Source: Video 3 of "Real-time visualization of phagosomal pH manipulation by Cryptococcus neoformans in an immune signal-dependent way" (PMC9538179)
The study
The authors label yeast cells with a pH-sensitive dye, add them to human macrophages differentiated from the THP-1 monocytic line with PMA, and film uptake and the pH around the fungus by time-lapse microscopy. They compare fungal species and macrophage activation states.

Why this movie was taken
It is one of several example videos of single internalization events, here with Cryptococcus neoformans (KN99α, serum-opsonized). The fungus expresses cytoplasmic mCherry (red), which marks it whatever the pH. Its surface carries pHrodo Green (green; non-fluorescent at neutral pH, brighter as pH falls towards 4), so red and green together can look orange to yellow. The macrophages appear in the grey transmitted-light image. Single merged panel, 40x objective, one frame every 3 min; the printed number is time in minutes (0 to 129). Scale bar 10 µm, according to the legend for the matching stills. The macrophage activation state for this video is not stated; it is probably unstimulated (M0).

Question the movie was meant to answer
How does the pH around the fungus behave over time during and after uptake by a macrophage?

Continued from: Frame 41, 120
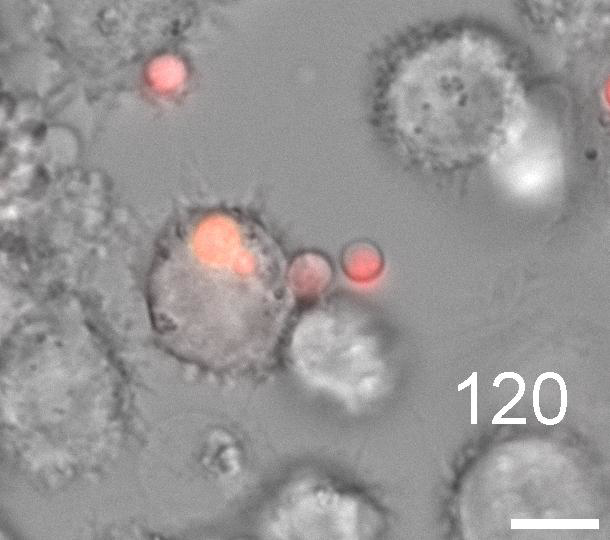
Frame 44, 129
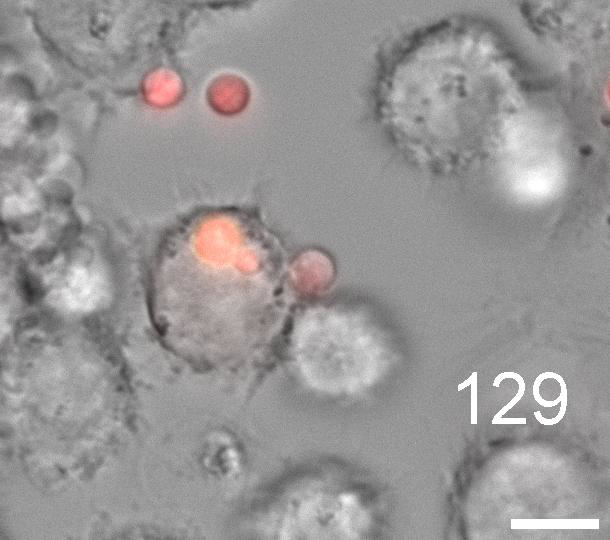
The large yeast's phagosome has settled at a weak but persistent pHrodo signal, almost unchanged since 120 min and about a third of its displayed peak. A thin rim can still be made out, no stronger than before. Proton pumping and leak may now balance at a higher pH, but depleted dye in acid could look the same. The whole course is therefore acidification soon after uptake, a strong signal to about 51 min, and a steady loss to 84 min. An abrupt change in the yeast and its host follows at 84–87 min, with little fall in the yeast's own signal, then a further slow loss without recovery. Mother and bud keep their mCherry, and their host stays rounded.

The right-hand yeast leaves the marginal yeast and travels about 25 µm past the host's upper edge, slowing from roughly 11 to 7 µm per frame. It stops short of the contested yeast, which moves about 2 µm away from the upper macrophage while a strand still holds it. The traveller could be drifting or on an unseen tether. Neither yeast shows evident pHrodo, nor does the marginal one.

At left, a macrophage bulges into large blebs, suggesting a weakened cortex, perhaps from stress or death.

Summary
A THP-1 macrophage draws its membrane around an opsonized, budded *Cryptococcus* by 3–6 min and pulls it inward by 9 min. Exact sealing is not visible. Known phagosome biology predicts that endosomes and lysosomes then deliver V-ATPases that pump in protons. Consistent with this, surface pHrodo appears faintly at 9 min, is clear at 12 min and climbs to near saturation by 30–42 min, with the bud brightening in step. It stays strong until about 51 min, then falls steadily to about half by 84 min. At 84–87 min the pHrodo rim breaks up, the yeast's outline shrinks by about 8% and a haze in both fluorescence channels fills the host, yet the signal over the yeast drops only about a tenth. It holds until about 105 min, declines again and settles near a third of its displayed peak by 120–129 min. Mother and bud keep bright mCherry, although saturation hides modest loss, and the host stays rounded with an intact outline. Yeast at the macrophage's margin, and another passed between two macrophages, show no evident pHrodo, consistent with staying outside. Proton leak outpacing pumping probably explains the late loss, but dye loss could contribute.

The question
The movie answers partly. Acidification soon after uptake is clear: compare 0 and 6 min with 12, 18, 24 and 42 min, against yeasts at macrophage surfaces that show no evident pHrodo. So the internalized yeast's surroundings become acidic within minutes and stay so for at least 40 min. The later behaviour is less certain. The signal falls through 57, 69 and 78 min, shows no recovery after 87 min and is weak at 129 min, which suggests a partial rise in pH. Acid-exposed yeasts in another movie of the series stay bright for over an hour, which argues against bleaching alone if illumination was alike. Yeasts expelled from a host in a third movie lose nearly all signal at once, so the residual signal here suggests incomplete neutralization, unless haze over the yeast supplies it. However, the merged image gives no calibrated pH, saturation hides the peak and dye may be degraded or shed. This is also one event, so it cannot show how typical the course is.

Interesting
First, the change at 84–87 min could mark phagosome rupture with release of dyed material and fungal mCherry. Confidence in an abrupt event is high, because neighbouring cells stay sharp and gain no haze; confidence in its cause is low, because total pHrodo-channel signal in the host rises and autofluorescence is possible. The pHrodo part of the haze fades within about 30 min while the mCherry part persists. Galectin-3 and ESCRT reporters, a pH-insensitive wall dye, an unlabelled-yeast control and a final nigericin clamp at known pH would separate rupture, leakage, autofluorescence and dye loss.

Second, two macrophages repeatedly pull one yeast back and forth through fine strands, yet neither visibly ingests it, and the marginal yeast also stays bound for two hours. Opposing tension may prevent cup closure, or opsonin may be patchy. I am confident of the movement, not the cause. Membrane and actin labels, C3 staining and laser-cutting a strand would test this.

Third, the bud stays dimmer in pHrodo than its mother but rises and falls with her, so it probably shares her acidic compartment and carries less dye; confidence is moderate. How much dye a new wall receives is open, since the authors report that pHrodo seems to pass to the growing bud in *Candida albicans*. A pH-insensitive co-label and a luminal acid probe would distinguish dye load from pH.

